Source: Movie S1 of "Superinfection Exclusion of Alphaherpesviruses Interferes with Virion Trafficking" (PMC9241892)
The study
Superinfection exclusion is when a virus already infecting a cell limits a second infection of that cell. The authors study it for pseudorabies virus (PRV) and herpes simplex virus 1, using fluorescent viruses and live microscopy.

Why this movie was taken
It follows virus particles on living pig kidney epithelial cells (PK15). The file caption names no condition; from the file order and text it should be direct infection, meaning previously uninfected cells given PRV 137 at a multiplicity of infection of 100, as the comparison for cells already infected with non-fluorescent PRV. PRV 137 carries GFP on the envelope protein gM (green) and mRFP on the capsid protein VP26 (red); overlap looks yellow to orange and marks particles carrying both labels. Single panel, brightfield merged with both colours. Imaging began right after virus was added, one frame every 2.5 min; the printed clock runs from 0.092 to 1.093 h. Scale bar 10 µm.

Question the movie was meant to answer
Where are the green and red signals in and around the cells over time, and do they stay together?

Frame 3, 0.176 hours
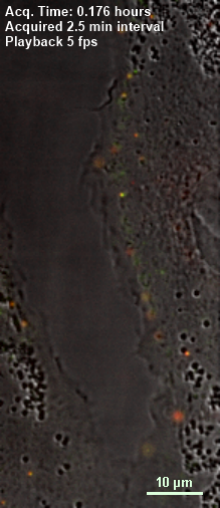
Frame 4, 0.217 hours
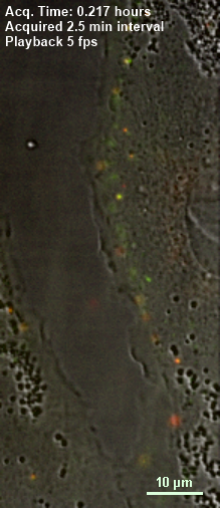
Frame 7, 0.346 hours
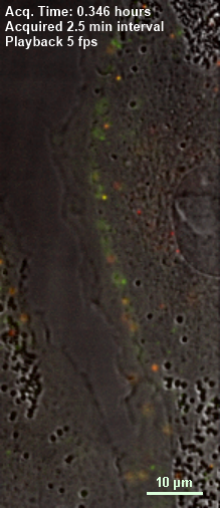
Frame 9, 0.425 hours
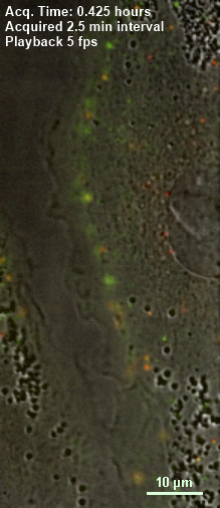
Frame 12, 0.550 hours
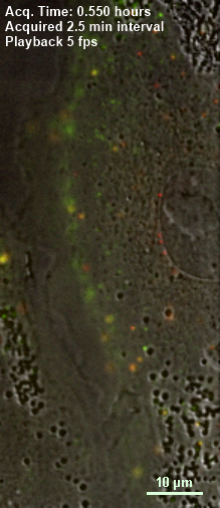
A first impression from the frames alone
GM-rich band stays behind the leading edge and travels with the spreading cell, mostly without matching VP26. Seen: patchy gM signal forms a ribbon parallel to the margin, with the thin lamellipodium extending beyond it. The ribbon advances faster than the nucleus and contains both gM-only patches and dual-labelled particles. Free diffusion of gM after fusion should spread signal over the membrane rather than keep a ribbon. Inference: particles, or envelope left by fusion, may be held or swept to the lamellipodium-lamella boundary by cortical actin and retrograde flow, making this a preferred binding or entry zone. Capsid-free particles collecting there, or thickness and focus effects at the cell edge, are alternatives. Weak patches already at frame 1 mean that part may be autofluorescence.

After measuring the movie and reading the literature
Virus ribbon rides behind a spreading cell's edge
In one pig kidney cell spreading into a gap, herpesvirus particles and capsid-free envelope signal form a narrow strip a few micrometres behind the moving edge and travel forward with the cell; what gathers and holds them there was not tested.

This rests on one spreading cell in one movie. Actin, membrane, depth and mock infection were not imaged, so the cause is untested.

The right-hand cell spreads leftward across a gap while virus settles on it. With brightfield removed, gM forms a ribbon 2-3 µm wide along the margin in all 25 frames. A smooth lamellipodium, 2-7 µm deep by eye, lies ahead; granular cytoplasm starts 4-8 µm behind. The ribbon advances 22-30 µm/h, later 11-17 µm/h, and outruns the nucleus. Its contents stay: 51 of 55 tracks starting in it also end in it. The first reader's observation is real.

Two corrections. The ribbon is not unusually capsid-poor: 51-62% of its gM spots lack clear VP26, as do 59-74% inside the cell, and VP26 is itself enriched there. Its diffuse look is largely defocus, in both colours. Its brightness grows, but its count of gM spots does not, and display scaling is uneven, so continuous accumulation is only partly established.

The simplest reading is that particles are held at the rear of the lamellipodium and carried with the lamella. Spreading cells do have an advancing boundary there between fast and slow actin flow, and surface beads ride that flow rearward. But the idea that virus is swept back into the ribbon fared poorly when tested: 4 of 15 tracks starting ahead reached it, only one of them before the neighbouring cell arrived, against 8 that came from the interior side. Landing near the free edge followed by passive carriage, or vesicles behind the edge, remain open.

The green-only signal has two candidate sources. The inoculum itself shows more green than red particles, and PRV makes capsid-free light particles. Yet green-only spots are only 17-22% in the superinfection movie, as expected if some here are envelopes left by fusion. That movie is one crowded, separately scaled field whose cell retracts, so it cannot test the ribbon.

A preferred entry zone is not supported: no capsid was followed from ribbon to nucleus.

The source paper plots the ribbon in Fig. 3C but the passages read do not describe it; Fig. 4 counts capsids without gM. Virus drift along filopodia is well known. Among papers found, none describes a lasting virus line at a moving lamellipodial base. This is a clear, single-cell new case of a known kind, to be settled by mock-infected spreading cells, an actin marker and faster imaging in depth.

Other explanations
1) Preferential landing near the free edge, then passive carriage, about 25%. For: a faint ribbon by f1-2 and little sign of a supply from ahead. Against: the more exposed lamellipodium is nearly empty. Compatible with holding.
2) Endosomes or vesicles just behind the edge, about 15%. For: tracks entering from the interior side (8). Against: none specific; not excluded.
3) Fold, thickness or autofluorescence as the whole ribbon, about 5-10%. For: weak brightfield line at the ribbon in f1-12 and signal already at f1. Against: separate trackable spots, increasing VP26 spots, and signal dropping where the cell is more granular. Mock cells are not available.
Source of the green-only part (a separate question, undecided). (a) Capsid-free particles in the stock, about 55%: Fig. 3B shows visibly more GFP than RFP puncta, and ribbon R/G is already 0.48 in f1-4. (b) Envelope left by fusion, about 35%: in S2, where entry is blocked, green-only spots are 17-22% against 51-62% in the S1 ribbon, but S2 is crowded, out of focus, separately scaled and a single field.
Defocus as the cause of the ribbon: rejected; it widens spots but does not enrich them.

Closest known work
Nearest: PMC2535565 (opened). In spreading cells, fast lamellipodial actin flow (0.5-7 µm/min) changes abruptly to slow lamellar flow (0.05-2.5 µm/min) at a boundary that advances with the cell. Same geometry; no virus or surface particles in the passages read. What is left as new: virus particles and gM signal lying as a lasting line at about that place.
PMC5299216 (opened): beads bound to the lamellipodial surface are carried rearward by actin; single beads, no line.
PMC2518865 (opened): human papillomavirus carried on filopodia and retraction fibres at actin-flow speed.
PMC2777510 (opened): review of virus movement on the plasma membrane, drift on filopodia.
PMC10704452 (opened): review of herpes simplex virus surfing along filopodia; closest virus, different structure.
PMC8659615 (opened): PRV produces light particles without capsids.
PMC4256261 (search result only): PRV exit by TIRF.

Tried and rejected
Against the reading: (a) transport from ahead was tested and gave 4 tracks of 15, only 1 before contact, against 8 entering from the interior; the earlier claim of three later pickups is narrowed, since one of them (y 327) was not recovered as such at the lower threshold. (b) Ribbon gM spot number did not grow, so growth in brightness may be partly display scaling. (c) Ribbon spots are not more capsid-poor than interior spots. (d) The raw green-red correlation along the ribbon (0.52-0.86) was inflated by bleed; unmixed it is 0.09-0.67 and near or below the shift control in many late frames. (e) Granular cytoplasm begins 4-8 µm behind the ribbon, so it is not at the organelle boundary. (f) Automatic margin detection is noisy. (g) The mid-cytoplasm patch track (correlation 0.16-0.41) was discarded. (h) A second ribbon in the neighbouring cell could not be established. Track counts depend on the linking rule, a forward-biased nearest neighbour, which favours tracks that move with the ribbon.

